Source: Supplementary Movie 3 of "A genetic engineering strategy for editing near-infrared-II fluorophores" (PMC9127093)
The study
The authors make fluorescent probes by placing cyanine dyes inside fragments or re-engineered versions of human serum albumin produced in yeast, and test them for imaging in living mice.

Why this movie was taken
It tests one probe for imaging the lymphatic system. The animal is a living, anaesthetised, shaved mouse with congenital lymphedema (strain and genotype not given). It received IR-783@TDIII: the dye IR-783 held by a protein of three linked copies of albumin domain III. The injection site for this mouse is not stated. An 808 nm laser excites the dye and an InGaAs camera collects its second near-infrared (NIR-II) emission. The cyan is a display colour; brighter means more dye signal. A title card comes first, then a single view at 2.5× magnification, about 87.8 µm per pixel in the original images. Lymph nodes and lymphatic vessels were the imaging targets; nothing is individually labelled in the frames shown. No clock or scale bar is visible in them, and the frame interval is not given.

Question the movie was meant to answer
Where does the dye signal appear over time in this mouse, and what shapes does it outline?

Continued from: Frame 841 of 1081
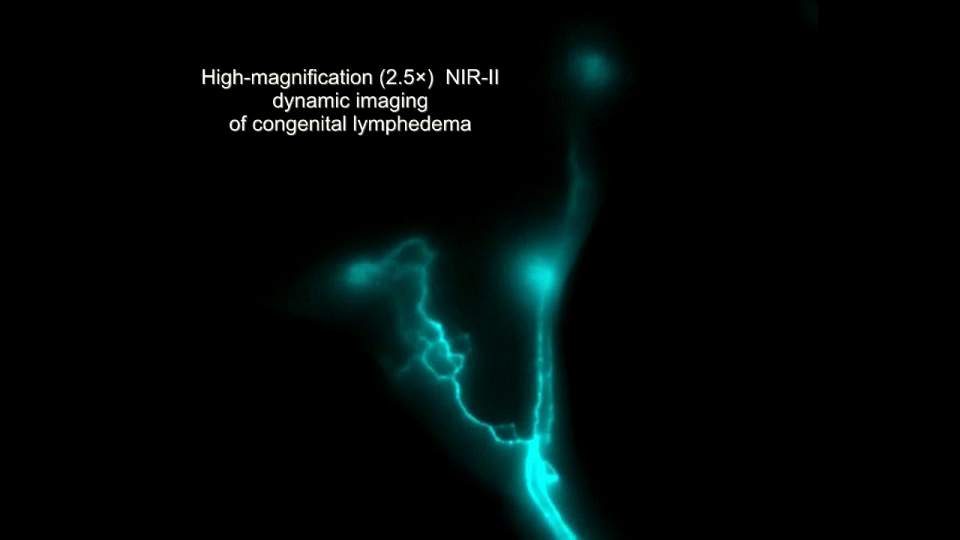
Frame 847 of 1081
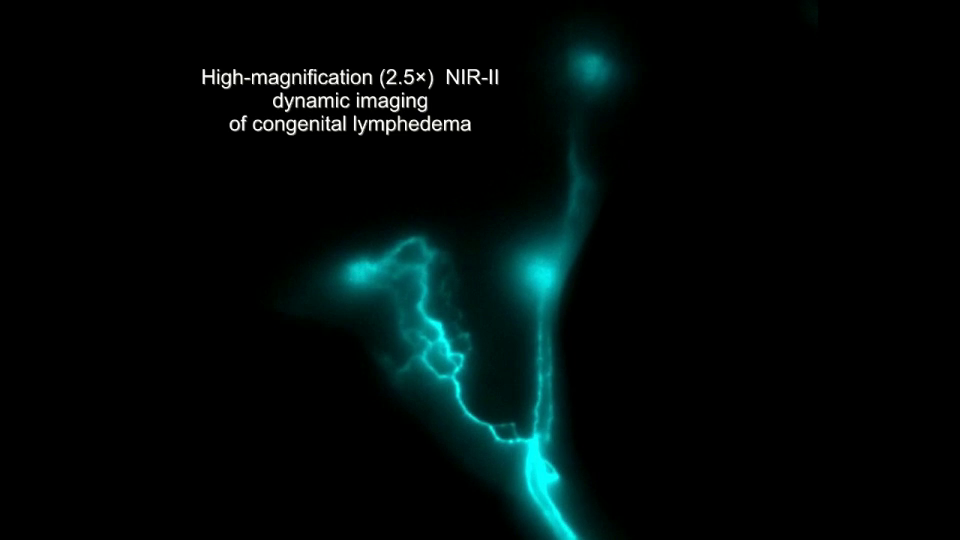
The pulse of lymph now travels on along both routes. In the side route the ring and winding vessel gain dye first, then the larger loop's arms, and the second candidate node last, rising by about half. That order is clear evidence that lymph moves outward from the trunk here. The patch responds quickly to its feeders, so it is receiving lymph, but a node, converging vessels or a pool would all do this.

A faint, beaded mesh also appears on the trunk-facing side, between the ring's side loop and the larger loop, where little was outlined before. The surge is probably pushing dye into fine, poorly supplied branches, as raised pressure in a plexus without effective valves could. Its broken outline suggests partial filling of vessels more than leakage.

Along the central route the vessel before the first candidate node dims slightly while that node holds its gain. The trace beyond it brightens by about a third and extends as a thin line across the formerly dark gap to the far spot, which gains about 40%. A vessel therefore probably links the first node to the far spot, and dye is passing along it, although the last stretch blends with scatter from the spot.

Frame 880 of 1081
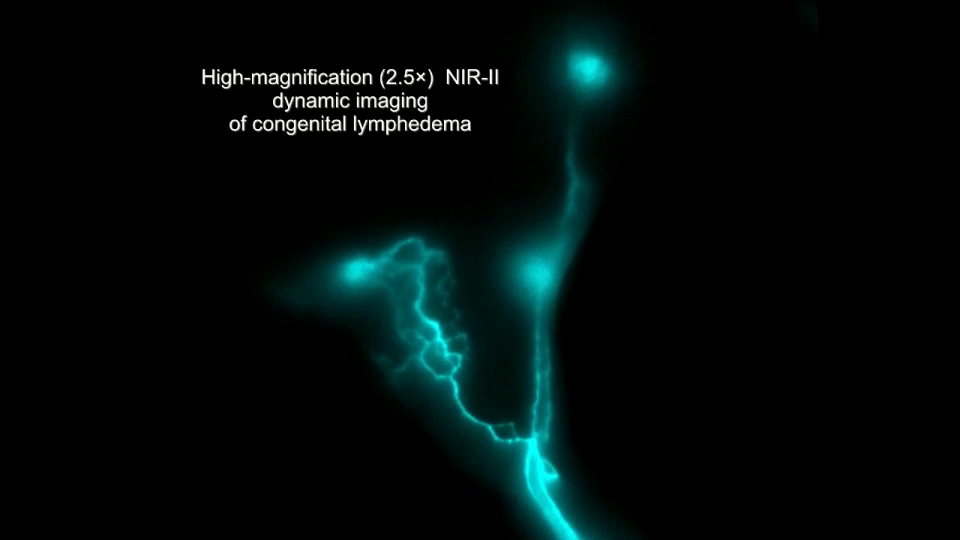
The pulse of lymph has now reached the end of both routes. Along the side route, the second candidate node brightens quickly to a peak around frames 855–863, then gives back most of what it gained in this interval, while the loop vessels feeding it rise and fall with it but stay outlined. It remains about twice as bright as before the pulse, so it keeps much of the delivered dye. This fits lymph passing through a retaining site, or a distended pool partly emptying. A faint haze extends from its outer side, perhaps from a deeper outlet or scatter, so onward drainage is not proven.

The far spot brightens by about 70%, mostly before frame 871, then levels off. The first candidate node dims by about a tenth, and the vessel between them stays filled, with a faint line now continuing to the spot. The gain therefore moved down the central route in order: first node, post-nodal vessel, last stretch, then far spot about ten frames after the node. This is expected if lymph crosses a node and a deep vessel before reaching the next node. The different late trends of the three patches argue against an illumination change.

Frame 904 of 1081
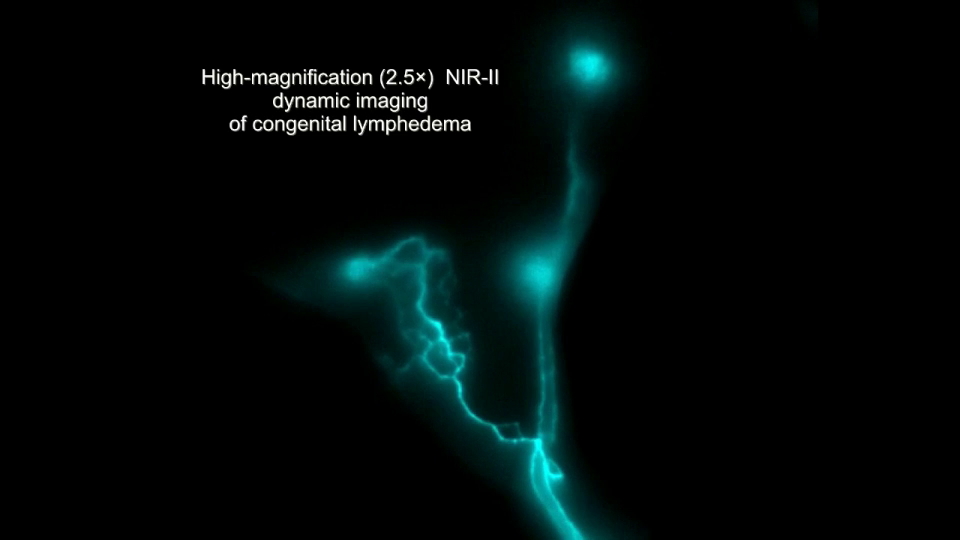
Lymph delivered by the last pulse is draining down in the trunk and side route, while the far spot keeps its gain. The trunk loses about a quarter of its signal and the central vessel becomes fainter, as expected if upstream delivery is easing. The ring, loop and winding vessels remain connected but lose between an eighth and a fifth.

The second candidate node fades more gently, by about a tenth when it lies in its usual position. It is therefore not emptying faster than its feeders, which fits some retention, or a pool draining slowly, and gives no new support to rapid transit. The faint haze on its outer side persists without clearly growing, so neither an outlet nor leakage is shown. The first candidate node and the trace beyond it nearly hold.

At the end, the trunk and second candidate node shift while the far spot barely moves, probably a deep breath or limb twitch. The trunk stops dimming as this movement begins, and its small loop brightens again by frame 903. Movement may be starting to push new dye in, although a change in the loop's position could contribute.

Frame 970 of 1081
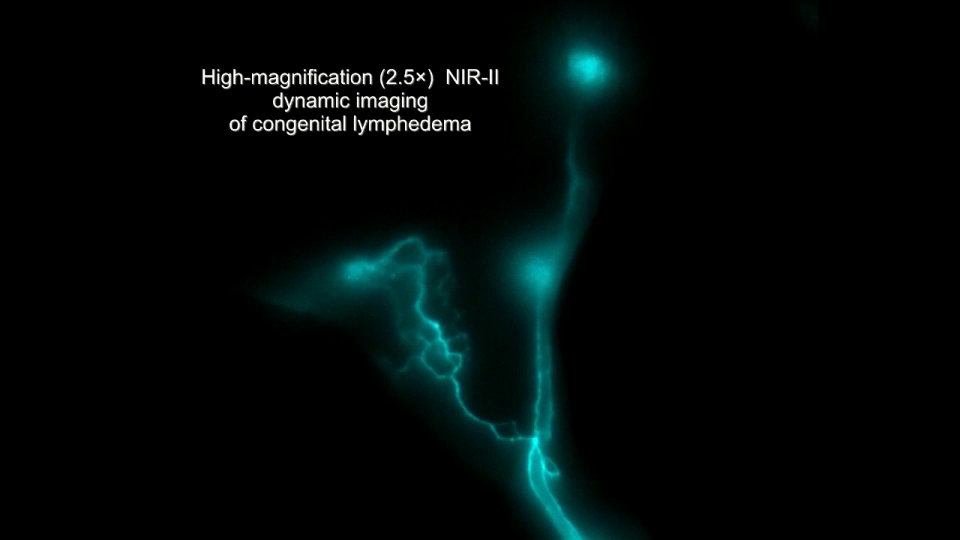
Lymph is being topped up in small pulses that come with body movement, between spells of drainage. From about frame 903 to 919 the tissue shifts repeatedly and the trunk regains about a sixth of its signal. The small loop, the parallel vessel and the winding vessel brighten with it, and the larger loop's outer arm a little later. The trunk then fades, and with one abrupt shift near 951 it rises again by about a fifth, before fading once more. Movement can change apparent brightness, but signal also rises along vessels outside the trunk, so some of this is probably lymph squeezed in from upstream.

Between these pulses the ring, winding vessel and larger loop dim together and stay connected, with none of the abrupt local emptying seen earlier. Easing supply and dilution by clearer lymph fit this best, though some photobleaching could add to it.

The first and second candidate nodes each end nearly a fifth dimmer, although the second repeatedly slides and blurs with movement, which exaggerates its drop. The haze on its outer side dips and recovers with the same shifts and does not grow, so leakage gains no support. The far spot rises slightly until about 915 and then nearly holds, so it behaves most like a retaining node.

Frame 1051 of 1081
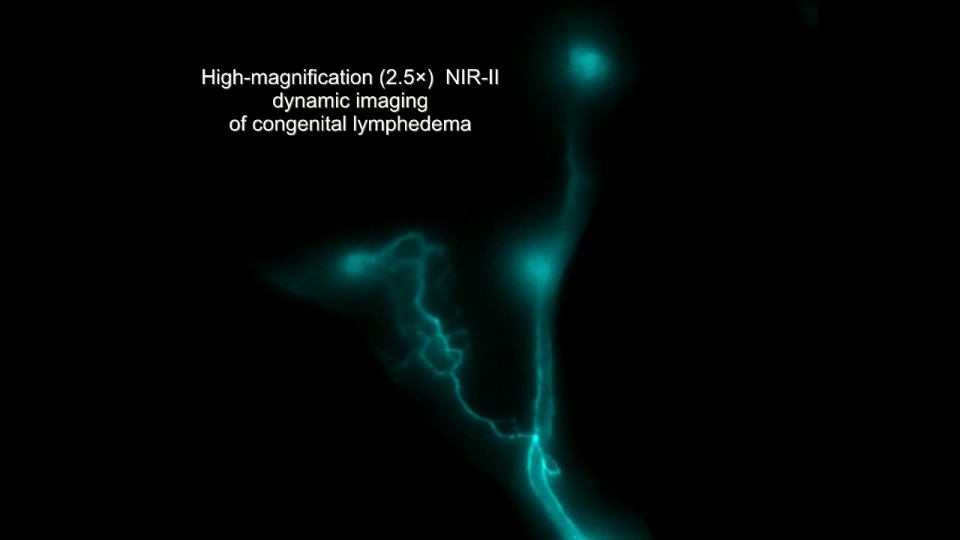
Lymph keeps clearing from the surge-filled vessels, with one small top-up on the way and a larger one just beginning. Near frames 977–985 the tissue shifts and the trunk gains about 15%. The mouse then lies still, and the trunk loses about 30% without interruption until 1047. The ring, winding vessel and larger loop dim with it, and the outer twigs and small mesh become fainter though still traceable. Supply therefore seems to fall whenever the body is quiet.

The patches do not decline alike. The far spot loses about a fifth, the first candidate node less than a tenth, and the second candidate node, when back in place, hardly changes from about 990 to 1047. Photobleaching alone would tend to affect them more evenly, so onward drainage from the far spot is likelier, though some bleaching may contribute.

At the end, the second candidate node and far spot shift abruptly and look dimmer, probably with a deep breath or twitch, so that last drop is not lost dye. In the same frames the trunk jumps by about a fifth, as if the movement drove in new lymph. The haze beside the second node holds until this shift, which gives no support to growing leakage.

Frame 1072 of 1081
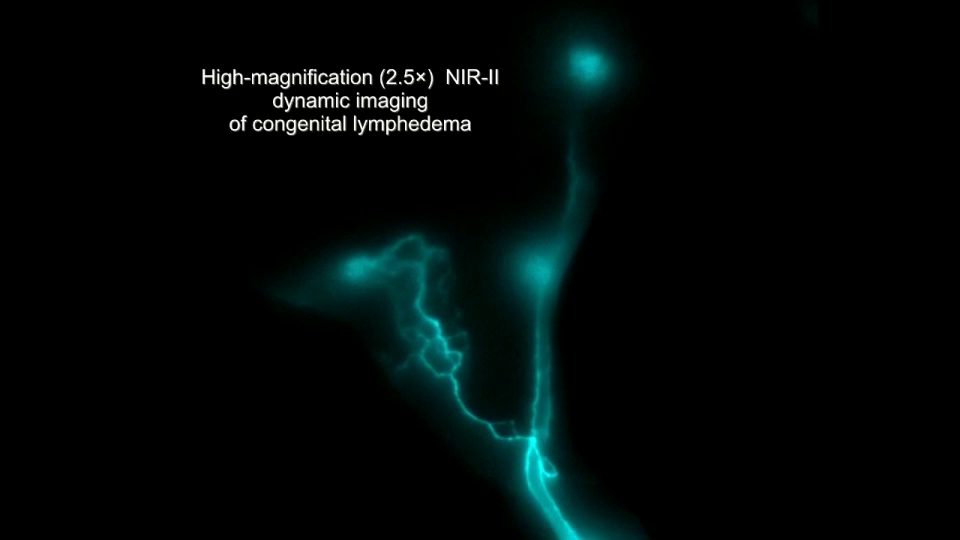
A further pulse of lymph is refilling the trunk and side route in steps that accompany body movement. The tissue jerks repeatedly, about every six to eight frames, and the trunk's signal climbs most at the jerks near 1057 and 1063, ending more than a third brighter. The winding vessel gains about half and the ring about 40%, with the ring's outer twigs and small mesh clearer again, and the larger loop gains more modestly. The order from trunk to ring to loop again shows lymph moving outward along this route.

The rise is slower than the earlier surges and no sharp filling front shows, as expected if each small compression adds a little lymph to vessels already holding dye. Deep breathing or limb twitches could both supply that compression. The jerks also move vessels in the field, so part of each small step may be displacement.

The first candidate node holds, and the second returns to about the same brightness each time it slides back into place. The far spot recovers slightly, mainly as it too returns to position. New dye has therefore not measurably raised their signal. The conduits' earlier dimming is again reversed, which points to varying supply more than to photobleaching.

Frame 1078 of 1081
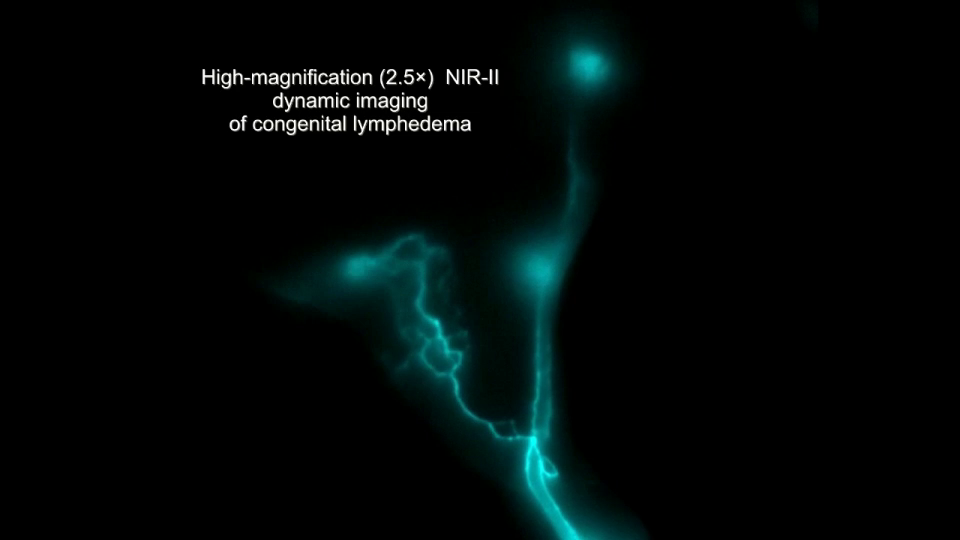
The latest pulse of lymph pauses: trunk, small loop and side route keep roughly the dye they had gained, and neither the larger loop nor the second candidate node brightens further. Weaker driving pressure or dilution in the plexus could explain this, though the interval is too short to exclude a delayed arrival.

The tissue around the second candidate node shifts and blurs again, then its outlines return almost unchanged. The far spot makes the same brief excursion on a smaller scale, while the trunk moves less. A deep breath or twitch probably moved this tissue, which supports the reading that the node's apparent drops are largely movement. Unlike the jerks just before, this one brings no clear gain in the trunk by the end of the interval, so not every movement delivers lymph.

Dye therefore occupies a conducting trunk, a looping side plexus and three patches, probably including nodes. Drainage exists, but whether the plexus reflects backflow or a collateral remains unresolved.

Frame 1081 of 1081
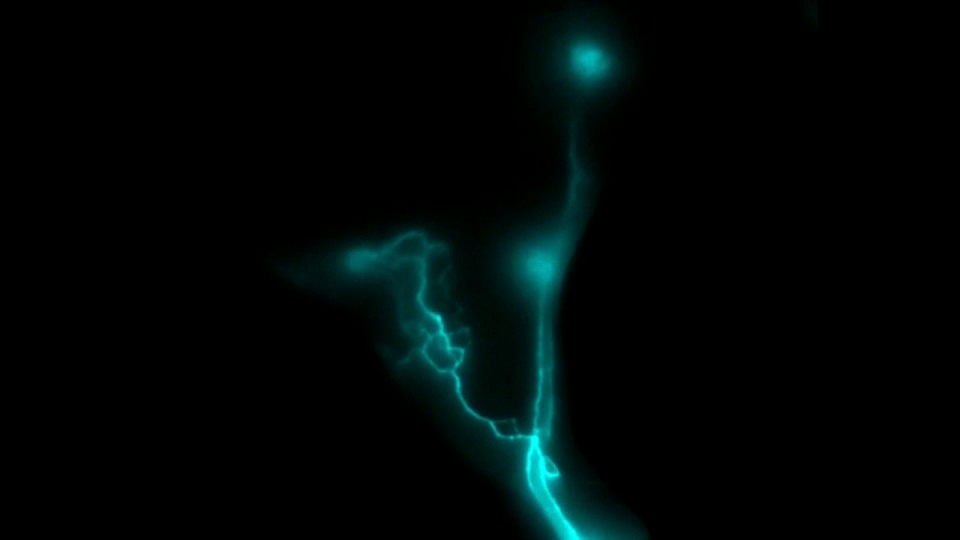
New lymph is still entering the trunk as the movie ends. Over the last frames the trunk brightens by about a sixth, with its small loop and the parallel vessel sharper, and the body jerks once more. Earlier refills also came with such jerks, so movement squeezing lymph in from upstream remains the likeliest driver, although changing position could account for part of the gain.

The second candidate node shifts with its loop vessels and becomes dimmer and blurrier, while the far spot and first candidate node shift the same way. Similar displacements reversed each time before, so this fading is more likely tissue tilting or leaving focus than dye draining. The movie ends before any recovery can be seen.

The winding vessel and ring stay filled, but no brightening passes on to the larger loop, so if this dye reaches the side route's end, it does so after the recording. The first candidate node and the far spot remain linked by a faint line, which supports a continuous central route.

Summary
Lymphatics return leaked fluid and protein to the blood. Here they carry an albumin-domain probe from an unseen upstream source through a trunk that splits into two routes. No clock is shown, so times are frame numbers.

The trunk's paired vessels fill at 11–13. A side branch opens by 16 and becomes a looping plexus by 25, while the central route feeds a first candidate node. By 196 the plexus ends in a second patch, and a far spot is emerging. From 31 to 819 the animal is almost still and the trunk loses about two thirds of its signal. Meanwhile the vessel beyond the first node fills and clears rhythmically, and side-route segments empty and refill.

Body movement then begins, and dye surges into the trunk at 823–827 and 837–841. The second surge crosses the plexus to its end patch by 847 and the central route to the far spot, which levels off by about 880. Smaller refills follow at 903–919, 951, 977–985 and from 1049 to the end, mostly with movement. Intrinsic pumping plus movement-driven supply fits best; photobleaching may contribute.

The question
Largely answered for place and shape. Dye appears in the trunk (11–13), the side branch (16), the mesh and first patch (25), the larger loop (61), then the second patch and a barely visible far spot (196). By 904 it outlines paired vessels with a small loop, a central vessel, a polygonal plexus with fine branches, and three rounded patches. From the second surge, a faint line also bridges the gap to the far spot.

Their identities are less certain. The first patch and far spot are probably nodes in series; in BALB/c mice one foot route runs through the popliteal to the sciatic node [PMC5935665], but the body region here is not stated. The second patch may be a node, converging vessels or a pool. Backflow and collateral drainage are not separated, and without a healthy mouse here, the plexus cannot be called abnormal.

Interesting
1. The vessel beyond the first node fills about every 46 frames (13 times, 225–787), and its end nearer the far spot fills about 8 frames later. The trunk's small loop cycles about every 36 frames. Confidence: high for rhythm, moderate for contraction, since diameter is unresolved. Exposed mouse flank collectors contract about 6.5 times per minute [PMC4785392], but no clock allows comparison. Test: timed diameter imaging with a contraction blocker.

2. Most refills of the trunk after 821 coincide with body movement, and the trunk fades when the body is still. In sheep hindlimb, external forces can raise lymph flow about fourfold [PMC7763507]. Confidence: moderate, because some movements bring no gain and displacement alters brightness. Test: controlled passive limb movement.

3. One site in the winding vessel just beyond the ring empties repeatedly (587, 713, about 800), each time spreading both ways. A drifting dye packet would move one way, so local contraction is favoured, which suggests muscle in the plexus. Confidence: moderate. Test: smooth-muscle actin and LYVE1 staining, with healthy littermates. After the surge all three patches lose about a third of their peak by 1047, so retention does not clearly separate them.

